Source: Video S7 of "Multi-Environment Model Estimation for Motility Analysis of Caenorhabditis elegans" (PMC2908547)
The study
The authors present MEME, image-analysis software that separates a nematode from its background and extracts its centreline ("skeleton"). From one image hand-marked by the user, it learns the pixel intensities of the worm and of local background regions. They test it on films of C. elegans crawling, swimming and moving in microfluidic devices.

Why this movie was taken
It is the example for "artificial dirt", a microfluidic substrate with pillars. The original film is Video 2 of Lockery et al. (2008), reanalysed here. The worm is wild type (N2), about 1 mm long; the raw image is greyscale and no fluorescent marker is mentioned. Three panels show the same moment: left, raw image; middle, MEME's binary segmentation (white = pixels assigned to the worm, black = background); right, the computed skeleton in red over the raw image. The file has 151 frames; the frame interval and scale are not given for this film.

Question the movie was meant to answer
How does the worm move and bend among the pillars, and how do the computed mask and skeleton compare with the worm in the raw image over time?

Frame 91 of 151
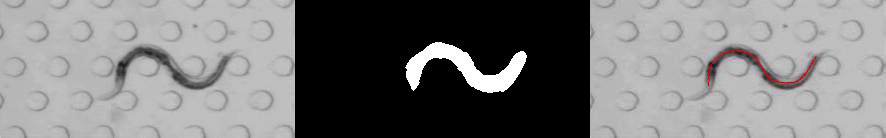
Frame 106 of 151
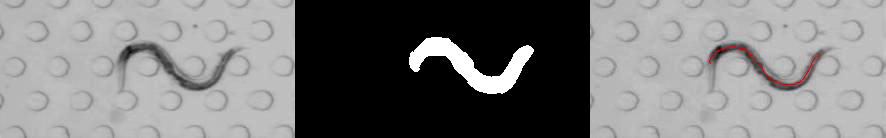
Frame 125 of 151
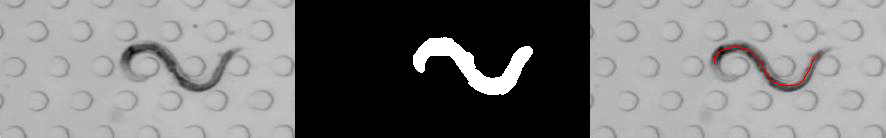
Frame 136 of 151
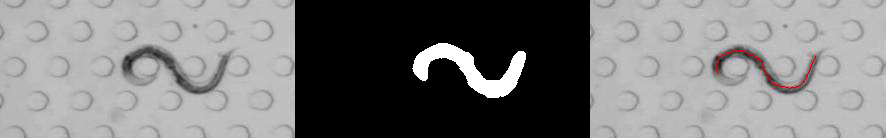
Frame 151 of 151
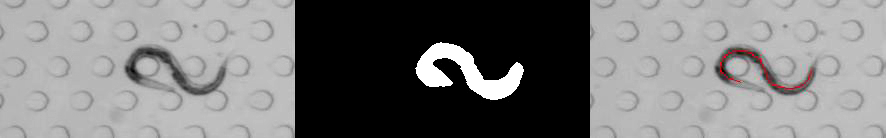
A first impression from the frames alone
A fast hook around a pillar comes before the trunk stops and turns back. Notes and frames give an order: the pale end hangs straight at 106, is swung inward by 108 and is hooked beneath the pillar by about 115. The trunk stops near 112 and begins moving back toward the hook after about 118. The bend therefore starts while the trunk is still finishing its earlier travel. In open environments a deep head bend after a long reversal is established behaviour. Here the bend is wrapped on a post, so the pillar may limit, guide or even anchor the turn (inference). A turn shaped by an obstacle would differ from the usual omega turn, where the worm's own body sets the geometry. This is a single event, so cause is not shown.

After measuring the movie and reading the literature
Worm's sudden hook: head slips off a post
In one filmed worm backing between posts, the nose left a post and flicked inward within one frame, just before the worm stopped, curled around the next post and set off forward in what looks like an ordinary sharp turn; similar flicks off posts happened twice earlier without any turn.

What could not be tested comes first: no post-free comparison with the same reversal exists here, muscle and force are not recorded, there is one worm and one turn, and the original Lockery paper and Figs 1, 5 and 6 images were not seen.

The sequence the first reader described is real. The pale end is the head, as anatomy and Fig. 8 show, so the worm is backing up for the first hundred or so frames. Near the end the head hooks inward, the trunk stops, and the worm starts forward with its head curled on a post; by frame 151 the nose has reached its own trunk.

A trunk kymograph shows backing at about half a pixel per frame until 106, standstill from 109 to 116, and forward travel from about 117. The flick at 107-108 precedes the stop by only one or two frames. A neck bend is present earlier, but I would not call it early turn onset: the curvature map shows an ordinary backward-travelling bend reaching the head then, and an earlier such bend was deeper than the neck bend at 107 without leading to a turn.

The flick moves the tip 14.6 pixels in one frame against a median of 1.4, mainly by bending the front of the head. The nose was on the lower post's rim just before. Two other large jumps occur, at 7-9 and 41-42: 3 of 3 start on a rim, and only 1 of 3 is followed by a turn. I infer that the nose catches on posts and springs free. Against this, rim contact holds in 53 of 138 frames, one contact ended without a flick, the head region changed nearly as fast at 71-73 with the tip off any post, and post-free films show end steps of similar size in body lengths. An active swing remains possible.

The enclosed post did not start the hook, which forms with the nose clear of it at twice its radius. It may limit the later curl, but the same radius occurs in the ordinary reversal bend at 54-72.

A deep head bend ending a long reversal is established. The paper plots this worm in Fig. 8 with its head already curled, but discusses only backward waves and says its skeleton code does not support omega bends. The post-array paper I opened leaves turning animals out. The result is an ordinary turn among posts, with nose release as a small, untested addition.

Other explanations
(1) Active head swing, post contact coincidental: fits the head swing known to start omega turns (PMC5030097), the 71-73 event and the contact that ended without a flick; does not readily explain 3 of 3 jumps starting on a rim. Not excluded, 30%.
(2) Inner post anchors or guides the turn: at release the arc radius is 22 px, about twice the post's, with the nose clear of it, so it did not start the bend. From 115 the nose is on its rim and the radius is 14-15 px (post plus half head width), so it may limit the curl. Against: the same radius (14.6-16.0 px) occurs in the ordinary reversal bend at 54-72, off-centre from its post. Initiation 5%, limiting the curl 35%, anchoring untestable.
(3) Flick causes the trunk stop: timing allows it, but 2 of 3 flicks did not stop the reversal. 5%.
(4) Neck bend before the stop is the ordinary backward wave reaching the head rather than early turn onset: fits the curvature map and the earlier 134-156 deg bend. 60%; one turn cannot separate them.
(5) Dropped frames or splice: trunk and background normal at 107->108. Under 2%.
(6) Pale end is the tail: against anatomy and Fig. 8. Under 3%.

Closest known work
Nearest: PMC5030097 (opened passages): the end of reversal and start of the omega turn are marked by a head swing, then a curvature pulse, with the body wave changing direction. Same order; agar without posts. 
PMC3614513 (opened passages): omega turn starts with a steep ventral head bend as forward movement restarts, likelier after long reversals. Touch-evoked; no posts in passages read.
PMC2430527 (opened passages): C. elegans in post arrays, speed measured in forward-moving worms only, turning or bending ones left out.
PMC9798981 (opened passages): micropillars restrict omega turns and redirect worms; passages read do not describe a curl on one post or nose release.
Lockery et al. 2008, origin of the film: not available under the id tried, unread.
Left as new: only the coincidence of head flicks with the nose leaving a post, 3 of 3 in one worm.

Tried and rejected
Tests the post-release claim needs but lacks: many worms, the same reversals without posts, and a full count of contacts that end with and without a flick (at least one without: 75-81). None could be run here.
Rejected: splice at 107/108; pale end as tail; inner post as starter of the hook; flick as sufficient cause of the stop (2 earlier flicks without stop).
Uninformative: head-step control in S2, S3, S6 gave maxima 0.061-0.075 body lengths per frame, overlapping two of the three flicks here (0.063, 0.077; third 0.096), with different frame rates and noise. So absolute flick speed is not shown to be unusual.
Discarded: skeletons after frame 138 (loop merges); first background estimate, which held a worm imprint.

